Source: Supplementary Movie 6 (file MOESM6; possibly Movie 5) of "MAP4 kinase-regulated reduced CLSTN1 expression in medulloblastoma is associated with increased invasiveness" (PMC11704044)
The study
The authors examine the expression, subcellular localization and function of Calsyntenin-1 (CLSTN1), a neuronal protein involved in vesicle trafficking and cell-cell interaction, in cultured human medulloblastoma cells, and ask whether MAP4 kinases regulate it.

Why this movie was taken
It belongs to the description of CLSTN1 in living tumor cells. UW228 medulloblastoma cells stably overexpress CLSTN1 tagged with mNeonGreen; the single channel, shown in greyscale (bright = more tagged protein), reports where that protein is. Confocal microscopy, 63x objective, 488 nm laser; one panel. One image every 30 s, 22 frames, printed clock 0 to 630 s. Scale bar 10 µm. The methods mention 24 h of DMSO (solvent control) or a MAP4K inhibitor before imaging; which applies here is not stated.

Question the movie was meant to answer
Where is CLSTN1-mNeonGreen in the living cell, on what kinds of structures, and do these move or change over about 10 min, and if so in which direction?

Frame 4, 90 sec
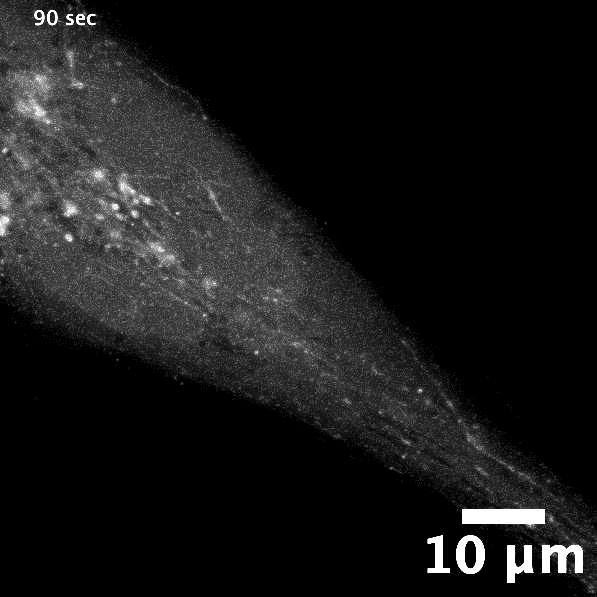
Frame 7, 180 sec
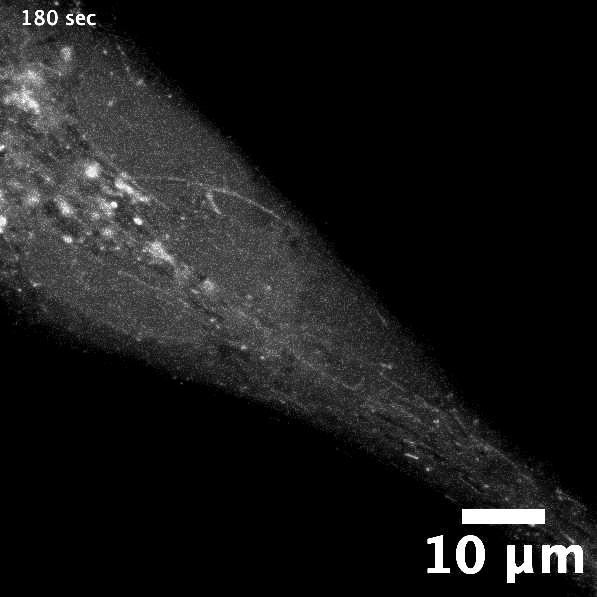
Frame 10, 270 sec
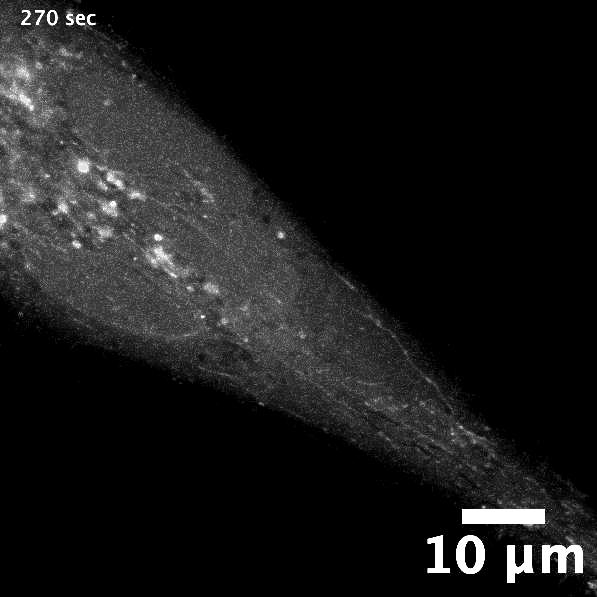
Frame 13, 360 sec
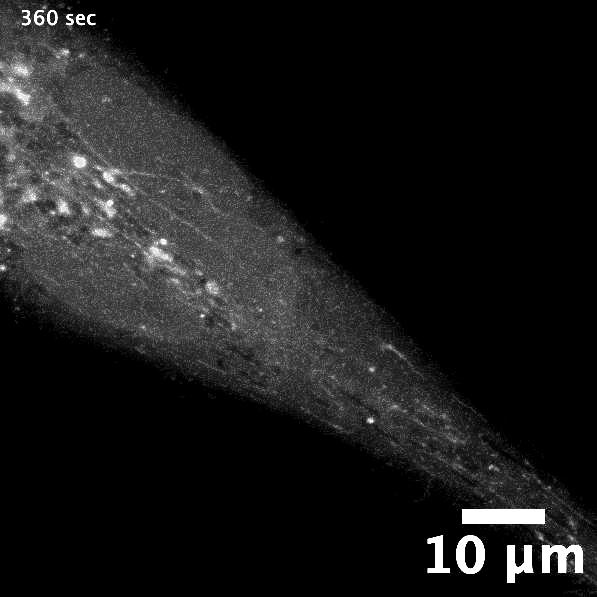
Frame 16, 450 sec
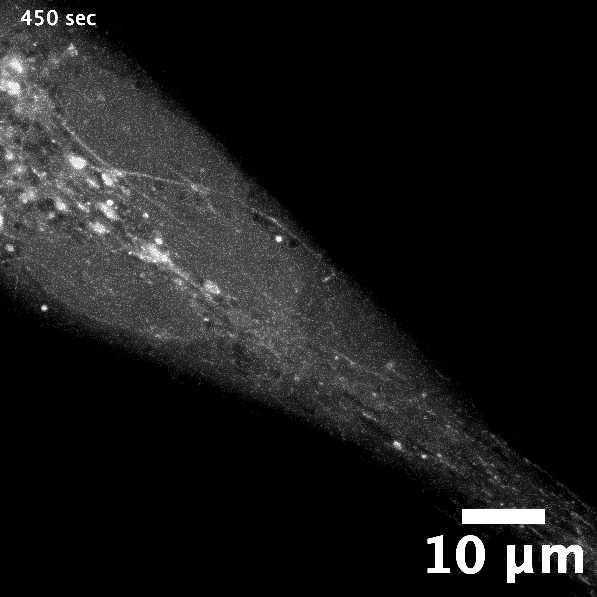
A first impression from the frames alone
A fixed fork may be where tubules are tethered and detached. Seen: the short tubule holds its place for minutes while others move. The second outgoing tubule meets it in a V at 120-180 s. At 210 s the carrier's rear hooks exactly there, not at the cluster. The short tubule has changed shape by 240 s. The later persistent arc has a knot at the same point, and a segment lies beyond it at 450 s. Inference: scission or tethering could occur at a preset site far from the donor membrane, such as a microtubule crossing or an ER or nuclear-envelope contact, and not at the cluster neck. Two overlapping tubules at different depths would look similar.

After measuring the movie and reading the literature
Is one spot cutting membrane tubes? Unproven
In one tumour cell, a short bright membrane tube sits for four minutes where long outgoing tubes pass, and one of three outgoing tubes is seen trailing from that spot, but the spot later drifts and nothing tested shows that it anchors or cuts the tubes.

The tests that would show tethering or cutting cannot be run here: the movie has one channel, one plane and 30 s between frames. What follows is one cell, three passages and one informative event.

CLSTN1 is a membrane protein that links cargo to kinesin-1. In this tumour cell it marks a central cluster and long thin tubules that leave along a curved route. The paper reports three such passages and marks them in Fig. 4B. The question was whether a fork about 10 µm from the cluster is a fixed place where tubules are held and cut.

Part of the description holds. A short bright tubule lies beside the route from the first frame, and its brightest point stays in place for four minutes. The second outgoing tubule meets it in a V at 120-180 s. At 210 s that carrier is bright from the fork outwards, weak towards the cluster, and bent into the bright point; at 240 s it has mostly moved on. In the 210 s frame the short tubule's connected signal halves. The wide movie shows the same V but is the same recording.

The interpretation is not shown. After 240 s the knot moves about 4 µm inward, partly with nearby organelles, so the site is not fixed. Only 1 of 3 passages is seen with its rear at the fork. In the third passage the arc looks joined through the knot by eye, but just beyond the old fork it is too dim to call joined or broken.

My preferred reading is two crossing or neighbouring tracks with a slow tubule on one (about 50%). The short tubule continues across the route above the null in 6 of 22 frames, two of which may be contaminated; in the key frames at 180 and 210 s it does not. That counts against a simple crossing. The route also seems to follow a cleft between nuclear lobes, judged by eye. A real connection with separation at 180-240 s remains possible (about 25%), because overlap does not explain the hook and the signal drop. Depth overlap is about 17%, and a preset, reused site about 6%. None of 3 movies of other cells clearly repeats it, but they were poorly suited.

Positioned fission is known for RAB6 carriers at Golgi hotspots and endosomes at ER contacts. What would be new is a distant site on a CLSTN1 tubule, and one event does not establish it. Fast volume imaging with tubulin and ER labels, scoring many carriers, and photobleaching the short tubule before a passage would decide.

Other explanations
1. Real membrane connection at the fork: the carrier branches from or drags on the short tubule and separates between 180 and 240 s. About 25%. For: V, hook, vertex shift, signal drop and no crossing arm at 180-210 s. Against: 1 of 3 passages; no z-stack; the short element survives and drifts.
2. A preset tether or fission site, reused by successive carriers. About 6%. For: 1 rear end at the fork (210 s), and a weak arc segment just beyond the old fork in the third passage at 450-630 s, which could be a gap. Against: the site moves about 4 µm; in the first passage the fork signal at 60 s is the short tubule itself, so no break can be placed there; no fission or ER marker.
3. Projection of structures at different depths, with no contact. About 17%. For: single plane, lobed smooth domains. Against: does not explain the signal drop at 210 s.
4. Noise, drift jump or splice. About 2%. No jump in registration; the wide export shows the same V, which rules out only crop or export faults because it is the same recording.

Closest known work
Nearest opened: PMC5665954 (passages): RAB6 carriers leave by fission at a limited number of hotspots (6.4 per Golgi). Same: preset fission places. Differs: on the Golgi itself, many events, not about 10 µm away. What would be left as new is only a distant site on a CLSTN1 tubule, and that rests on 1 event.
PMC9274145 (opened): ER contacts and bud-neck actin set where endosome buds divide; at the bud neck, with ER and actin labels.
PMC5412567 (opened): spastin and IST1 at ER-endosome contacts drive endosomal tubule fission; different organelle and marker.
PMC5397401 (opened): calsyntenin-1 organises microtubule polarity near axon branch points and, citing earlier work, regulates endosomal transport to them; no fission site.
PMC11245118 (abstract only): ER-associated actin marks organelle fission sites.
Searches for fission at microtubule crossings and cleavage of post-Golgi carriers gave no direct match; titles and abstracts of open papers only.

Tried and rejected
Patch registration of nuclear tips and cell edge gave inconsistent shifts, one at the search limit; not used. Its first run failed. Step tracking of the short tubule was unreliable (lowest correlation 0.57) and disagrees with the peak positions late in the movie. The parallel-strip null was contaminated by the short tubule. The 60 s frame as a second break at the fork was dropped, because the signal there is the short tubule's own. My claim in the first draft that the third passage is unbroken through the knot was withdrawn: the ridge just beyond the fork is below the null. The first draft also listed 120 s among frames with a crossing arm above the null; it is not (value 9).

